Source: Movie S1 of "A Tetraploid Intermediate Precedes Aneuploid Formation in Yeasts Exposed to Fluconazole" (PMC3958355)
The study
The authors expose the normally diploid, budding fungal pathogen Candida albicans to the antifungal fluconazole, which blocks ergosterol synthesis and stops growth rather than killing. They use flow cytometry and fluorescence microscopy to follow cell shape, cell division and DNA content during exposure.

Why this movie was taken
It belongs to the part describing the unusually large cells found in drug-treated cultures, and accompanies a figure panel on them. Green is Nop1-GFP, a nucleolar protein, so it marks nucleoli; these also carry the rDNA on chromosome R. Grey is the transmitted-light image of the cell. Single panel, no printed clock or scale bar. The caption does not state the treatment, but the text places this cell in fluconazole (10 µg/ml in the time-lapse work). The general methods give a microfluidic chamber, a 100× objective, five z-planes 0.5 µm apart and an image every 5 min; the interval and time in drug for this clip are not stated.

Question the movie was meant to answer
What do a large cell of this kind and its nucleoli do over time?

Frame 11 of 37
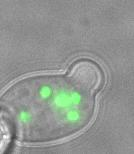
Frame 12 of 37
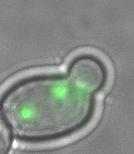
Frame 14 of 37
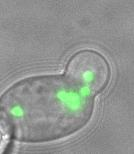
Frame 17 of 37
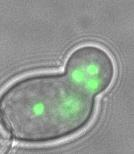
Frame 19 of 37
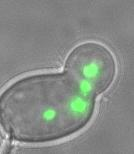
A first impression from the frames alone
Intact nucleoli move into a small, young bud one after another, with no sister left in the mother. Seen: a bud first visible at frame 8 already holds a compact Nop1 body by frame 13. A second stands in the neck at frame 14, a third is across by frame 17, and the large one crosses by frame 24. Each gain in the bud matches a loss in the mother, and visible bodies stay near five or fewer. Established: in a normal yeast cycle the nucleolus segregates through the neck during anaphase, one share to each cell. Inference: nuclear migration here is uncoupled from division and from bud size, so the bud can inherit several pre-existing nuclei. That would be a direct route to uneven ploidy.

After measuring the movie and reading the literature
Drug-swollen yeast moves nucleoli serially into bud
In one giant Candida cell under fluconazole, the mother's several nucleoli move into the bud one after another until almost none remain on the mother's side, and soon afterwards one is seen in the mother again.

Three tests this claim needs could not be run: DNA or envelope labelling, a spindle marker in this cell, and full-depth imaging. What follows concerns 1 of 1 giant cells.

A normal Candida yeast keeps its nucleolus in the mother until anaphase, when it stretches through the neck and leaves half on each side. Movie S2 shows this: one nucleolus reaches 525 px, then becomes 204 and 215 px.

The giant fluconazole-treated cell differs. Six Nop1 bodies are visible at first. A bud appears at frame 8, is empty at frame 11, and holds one body at frame 13. The bud's share of Nop1 then rises, unevenly because of focus, through 12, 24, 43, 66 and 82% to 95% at frame 25. Green in the mother's interior falls from 81,000 to 1,400. At 5 minutes per frame, fixed by Fig 2C, this takes about an hour. Net serial transfer is real.

'Intact, with no sister left' is weaker. An unresolved clump beside the neck hides what each early body leaves behind. The last body is followed without splitting for 50 minutes, but at frame 25 it is only about 0.7 um past the neck line. Frame 26 is out of focus, frame 27 has one fewer bud peak and a haze in the mother, and frame 28 has a body in the mother. It may simply have visited the neck and come back. Only one frame shows a cleanly empty mother. The mother's body later moves about 5.6 um in 5 minutes and looks larger; anaphase, a second body or focus could explain this. The first reader missed this reversal. It rules out lasting inheritance of everything by the bud, so the ploidy claim is unsupported here.

I favour movement of nuclei into the bud before anaphase (0.45), because the first arrival, 25 minutes after bud emergence, precedes the paper's drug-treated anaphases, though at a different drug time. The main rival is Movie S4, where a nucleolus divides across a neck and both parts enter the bud. A lobed single nucleus remains possible. None of five other movies repeats the serial transfer, but none holds a comparable cell.

The paper prints this cell in Fig 2C, including the emptied mother, and calls the pattern unusual; passages read do not describe the sequence. Figs 5 and S4, on trimeras, were not opened. Mobile nuclei are known in C. albicans hyphae, and daughter-first migration with return is normal in basidiomycete yeasts. What remains new is the serial, reversible traffic in one drug-treated cell.

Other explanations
1. Mitosis with both products entering the bud (0.3). For: Movie S4, 1 event: nucleolus at the neck f24, divided across it f25-26, both parts in the bud f27-28 (also Fig 4A). The paper reports sister nucleoli separating inside the mother in drug (Movie S3). Against: resolved peaks do not rise during transfer, but the clump makes this weak.

2. One lobed polyploid nucleus with several nucleoli threading the neck (0.2). For: the paper itself hedges between ChrR copies and nuclei; hyphal cells can keep up to 4 full-size nucleoli, of unresolved cause. Against: the last body is about 10 um from the bud-side body at f15 and moves separately.

3. Shuttling through the neck with no division at all (0.35 for the return event, not exclusive): the last body reached the neck at f25 and simply came back by f28. For: position at f25, one fewer bud peak and mother haze at f27. Against: larger area from f32, which focus or a second body could also give.

4. Focus or depth artefact: 0.05 for the transfer as a whole; 0.25 that a body was hidden in the mother at f25-26.

5. Splice or drift: unlikely; outlines grow continuously and the Fig 2C times are consistent.

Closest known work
PMC3958355 (source, opened): same cell, stills in Fig 2C; does not describe the order of transfer or the reversal in passages read.

PMC12584667 (opened), nearest in kind: basidiomycete yeasts move the nucleus into the daughter, divide there or near the neck and return one, with a transiently anucleate mother, stated as not observed in ascomycetous yeasts; it also cites dynein-mutant C. albicans with abnormal nuclear position and binucleate cells. Differs: one nucleus, another phylum, normal cycle.

PMC4767323 (opened), nearest in organism: C. albicans hyphae with Nop1-YFP; 0 of 42 divisions across the septal plane, mobile nuclei, up to 4 full-size nucleoli. Differs: one sister stays in the mother; filaments, no drug.

Abstracts only: PMC6392335, PMC11142667 (Cryptococcus), PMC13131616 (multi-budding Aureobasidium), PMC5797091 (Int1/Sep7 and ploidy).

Left as new: the step-by-step serial transfer of several Nop1 bodies in a drug-treated giant cell and its reversal, n = 1.

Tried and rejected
'No sister left at each crossing': not provable, because of the clump. The last body as a clean intact crossing: withdrawn, since it is only 0.7 um past the neck line at f25 and may have returned. A ten-minute empty mother: narrowed to one clean frame, f25. 'Defocused bodies always leave haze': rejected by f26. Integrated Nop1 as proof of no division: rejected, display-scaled and focus-dependent. Lasting inheritance of all nuclei by the bud: rejected by the body in the mother at f28. Ploidy outcome: not measurable from Nop1.

